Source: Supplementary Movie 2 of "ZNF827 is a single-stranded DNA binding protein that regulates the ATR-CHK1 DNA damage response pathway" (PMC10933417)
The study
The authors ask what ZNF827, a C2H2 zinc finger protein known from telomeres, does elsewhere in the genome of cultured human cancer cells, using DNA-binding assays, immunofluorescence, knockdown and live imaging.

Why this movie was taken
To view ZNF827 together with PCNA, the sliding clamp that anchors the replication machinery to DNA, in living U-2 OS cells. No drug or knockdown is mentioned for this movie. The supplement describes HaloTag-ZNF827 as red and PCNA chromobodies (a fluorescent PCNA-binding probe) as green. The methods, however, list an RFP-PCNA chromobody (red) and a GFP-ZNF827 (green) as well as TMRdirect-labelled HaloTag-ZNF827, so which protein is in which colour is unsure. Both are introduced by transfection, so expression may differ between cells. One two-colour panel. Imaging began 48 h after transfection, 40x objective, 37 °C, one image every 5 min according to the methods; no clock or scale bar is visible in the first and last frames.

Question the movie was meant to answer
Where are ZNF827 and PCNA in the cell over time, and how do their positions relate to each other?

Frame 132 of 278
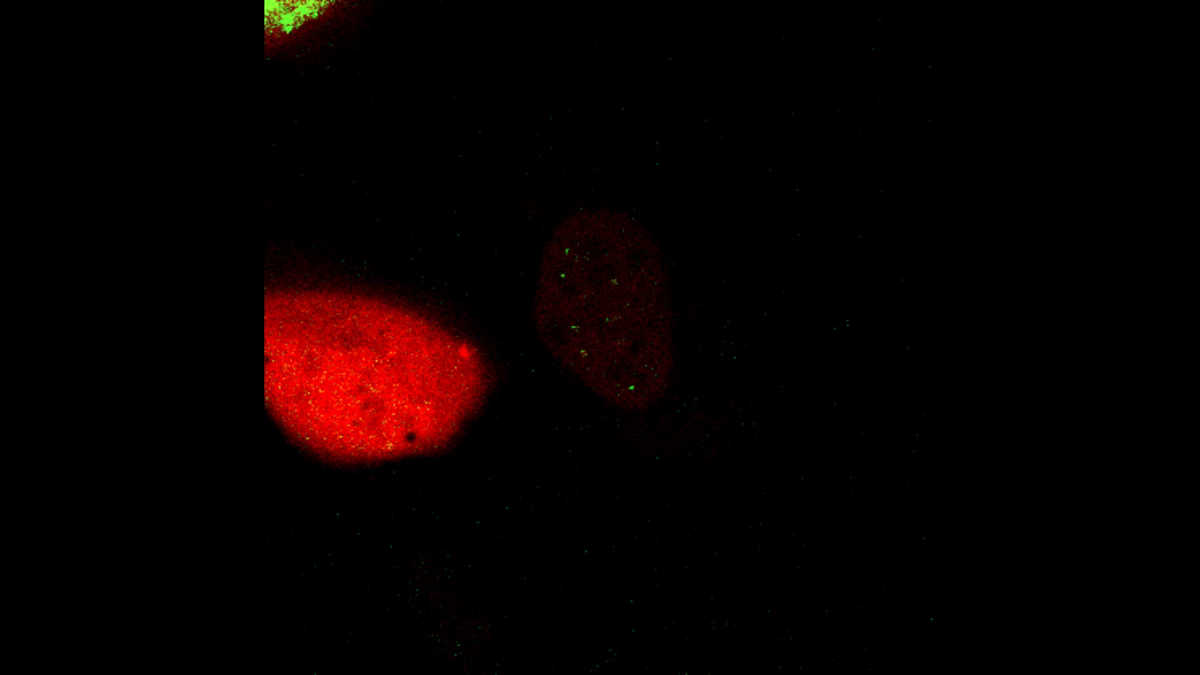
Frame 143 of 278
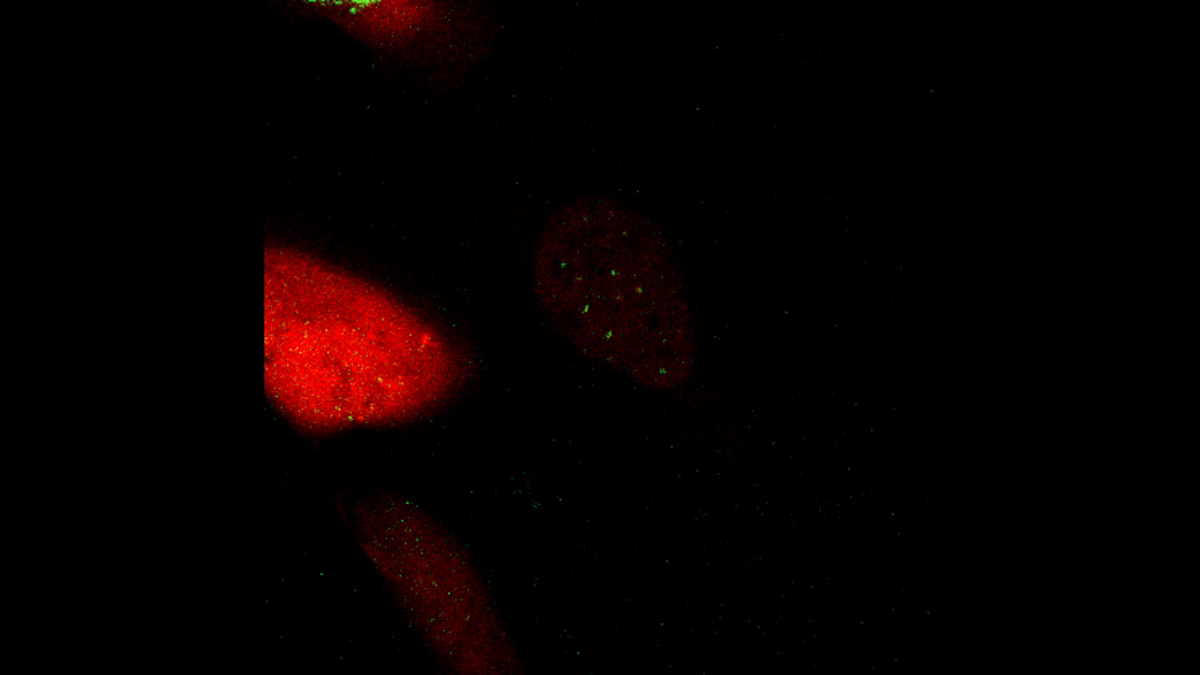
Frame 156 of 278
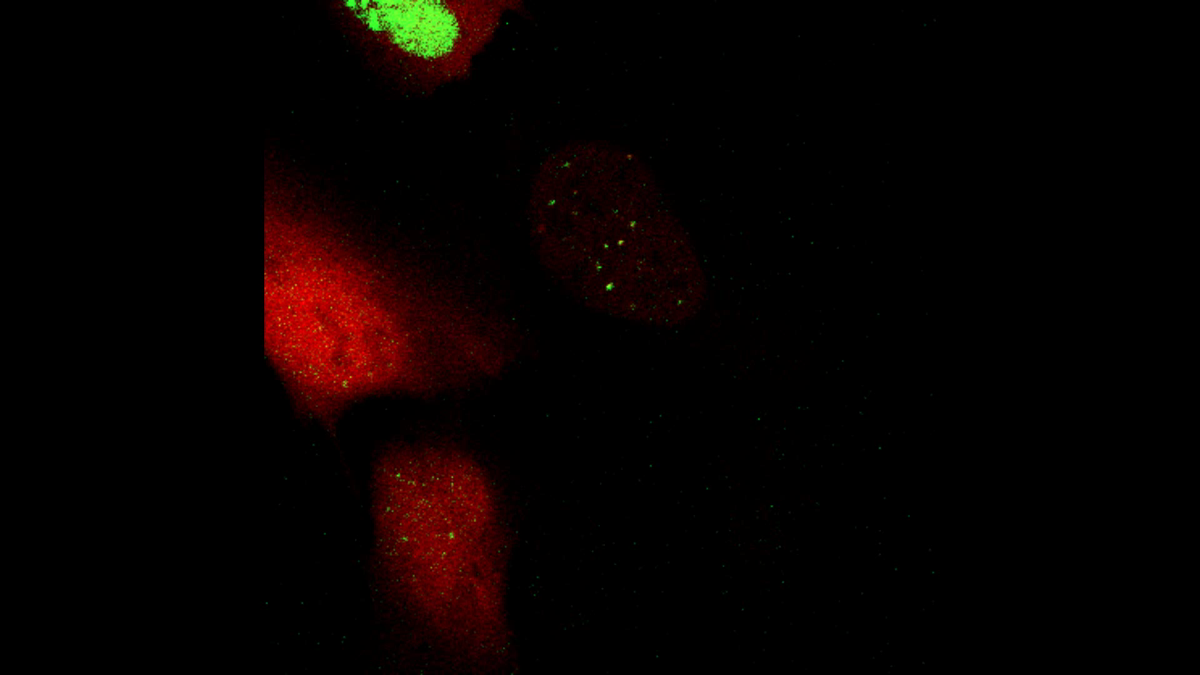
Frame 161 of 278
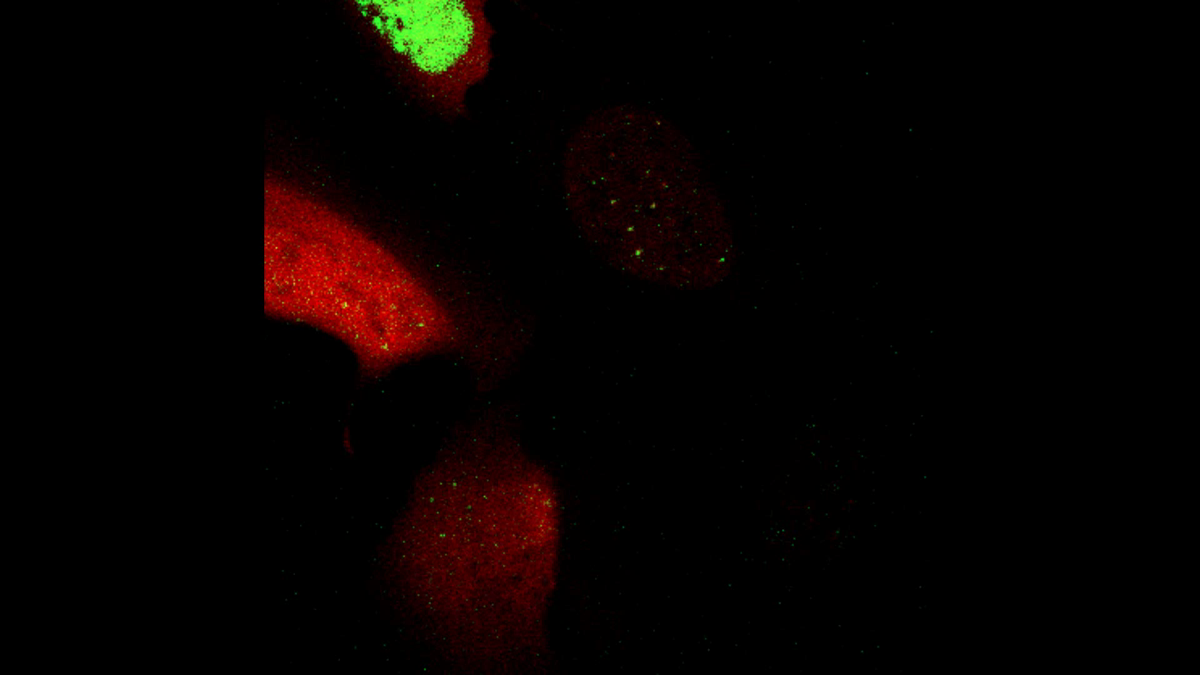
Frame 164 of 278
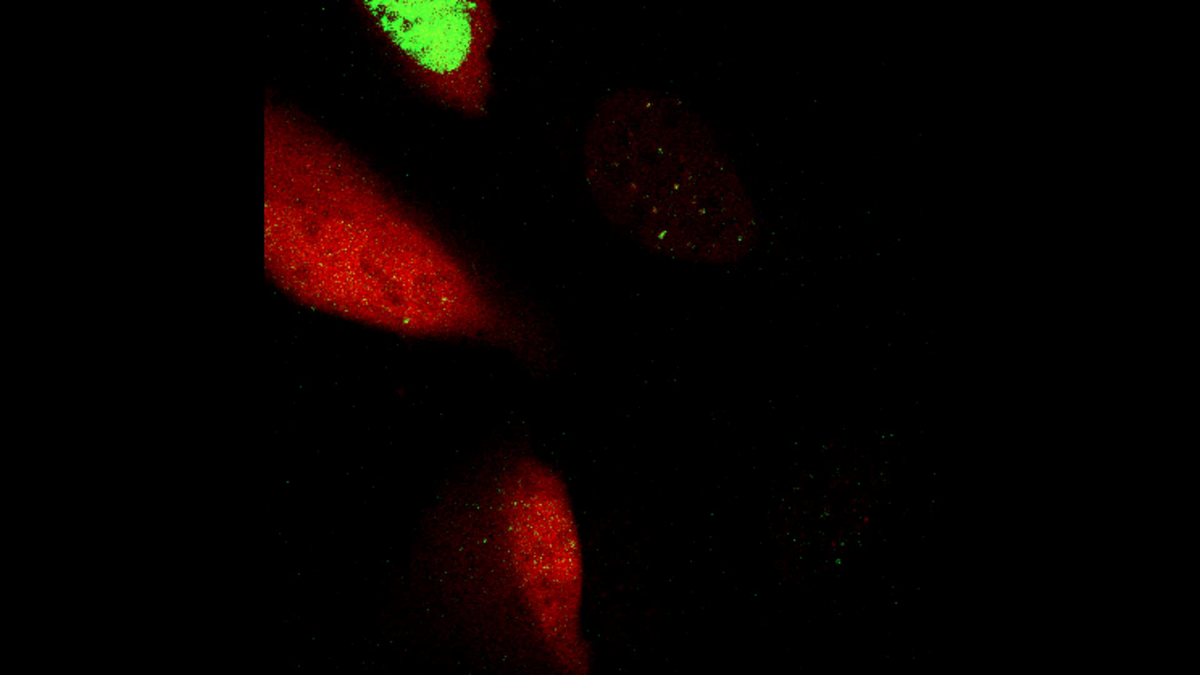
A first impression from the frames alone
Ordered relay: ZNF827-like puncta come first, PCNA builds on them hours later, ZNF827 thins out first, PCNA clears last, then mitosis. Seen: puncta of the sparse marker (probably ZNF827) stand almost alone around frames 127-143. Small PCNA foci then grow on most of them, clearest around frames 181-240. The puncta thin out by about frame 246, and a few PCNA foci outlast them to about 259. The nuclear boundary is lost soon afterwards. Simple co-recruitment would not predict this order of arrival and departure. Inference: the puncta may mark single-stranded or unfinished DNA, on which PCNA later supports filling-in synthesis. Filling in would remove ZNF827's substrate first, and clamp unloading would follow. ALT telomere synthesis in G2 is the main alternative.

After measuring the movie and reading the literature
ZNF827 dots brighten before PCNA in one nucleus
In one filmed cancer-cell nucleus, after the main DNA copying had ended, dots of the DNA-binding protein ZNF827 brightened before the replication clamp PCNA built up on many of them, but two neighbouring cells with such dots never showed PCNA joining, and the two proteins did not leave in a fixed order.

What cannot be tested here comes first: no label for ssDNA, DNA synthesis or telomeres accompanies PCNA, and only one nucleus was filmed from late S phase to mitosis with both kinds of dots. Cause and mechanism stay open.

That nucleus loses its last large PCNA foci near frame 105 and its boundary near 265. I take red as PCNA and green as ZNF827, from the methods and the S-phase patterns.

The arrival half of the claim is partly upheld, in 1 nucleus. Bright green puncta triple between frames 100 and 145. Their brightness then holds near 40 while red at them rises from 7 to 34, red/green 0.20 to 0.80, against a crosstalk of 0.17. After registration, 5 of 5 sites followed through both periods gained PCNA. Several results weaken it. Single-site lags are positive in 11 of 15 and not significant (P=0.09). Between a quarter and a third of early green puncta already carried some red, so 'almost alone' is too strong. PCNA fades at some sites while ZNF827 stays. Part of the late red rise may reflect a brighter chromobody pool. In 2 neighbouring cells green foci persist with red near crosstalk throughout, and in the right S-phase cells the association is weak.

The departure half fails. Loss lags have median zero, six each way, and red/green is steady as both fade up to frame 245. A green lead of 1-3 frames appears at paired sites around 246-248, while the nucleus folds. The two main PCNA foci that last were not leftovers: one was PCNA-only from at least 228, the other appeared about 242 without ZNF827. The idea that filling in removes ZNF827's substrate before clamp unloading therefore has no support here.

In Movie 1, ZNF827 and RPA foci persist to frame 98 and the nucleus is gone by 100. Early ZNF827 thinning did not repeat in that 1 nucleus, while RPA overlap is consistent with ssDNA at the puncta.

Rising expression may explain the green rise, since neighbours show it too, though not PCNA rising at constant green. Overexpression stress and independent recruitment to the same bodies are not excluded.

The paper reports persistent association only; a reviewer had suggested telomeres. RPA-assisted PCNA loading in repair and G2 synthesis in stressed U-2 OS cells are known. What remains is a lead from one nucleus: ZNF827 dots brighten before PCNA builds on many of them. Next: several G2 nuclei in z-stacks with telomere and EdU labels, at near-endogenous expression.

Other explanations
Percentages overlap; the rivals can be true together.
1. Rising GFP-ZNF827 expression after transfection sets the green rise, giving an apparent order. For: green foci also rise in the left cell (5.0 to 21.7 per frame, 106 to 190, then fluctuating 6.7-27.7) and the lower cell (2.8 to 12.8, 106 to 178; amplitude 30 to 77). Against: does not explain red rising at constant green while mean red fell. About 35%.
2. Stress from overexpression or imaging creates or prolongs the G2 lesions. For: long apparent G2, a neighbour dies. Against: no control either way. About 35% contribution.
3. Independent recruitment of both to the same bodies (for example ALT-associated PML bodies), PCNA not depending on ZNF827. For: green-only and red-only foci both exist. Against: nothing here excludes it. About 50%.
4. Channel crosstalk. For: early red is near the crosstalk level. Against: 0.17 measured against 0.80 late; red-only foci lack green. Under 5% for the late red.
5. Focus or shape change explains the joint late loss. For: folding and area loss after 240. Against: nuclear body and red-only foci stay sharp. About 40% contribution.
6. Brighter chromobody pool explains the red rise. For: mean red rises after 172. Against: most of the red rise came before. About 10%.

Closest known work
Nearest opened: PMC10933417 (source): same proteins and cell line, association only. New here: arrival before PCNA in one G2 nucleus.
PMC5239998 (opened in passages): yeast repair and purified proteins; RPA stimulates PCNA loading, Rad51 delays it, re-synthesis follows. Same order logic; no ZNF827, not human G2.
PMC9226383 (opened in passages): U-2 OS cells under mild aphidicolin stress continue DNA synthesis through G2 into M. Same stage and cell line; EdU under drug, no ZNF827 and no live PCNA order.
Not opened, abstract only: PMC8219667 (RPA-marked lesions inherited through mitosis, telomeres); PMC6538672 (FANCM loss and break-induced telomere synthesis in ALT); PMC11765805 (live PCNA/RPA1 in hydroxyurea stalling, PCNA leaves while RPA accumulates).
Left as new: the timing of PCNA after ZNF827 in G2, n = 1 nucleus.

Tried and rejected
Red threshold of about 3 noise SD: too many false spots, replaced by red amplitude at strong green sites. First registration script printed nothing, replaced by a downsampled version (lowest correlation 0.56, printed samples 0.88-0.96). Raw threshold-crossing lags: biased because red noise is about 6 times green noise; half-maximum lags used instead and these did not reach significance for arrival. 'PCNA outlasts ZNF827': rejected, lasting red foci had no prior green. Duplicate frames and crosstalk tested and rejected. Movie 1 counts: RPA foci fall from about 15 to 4 while ZNF827 foci fall from about 18 to 10 before mitosis; mask not checked by eye and bleaching possible, so not used for order.

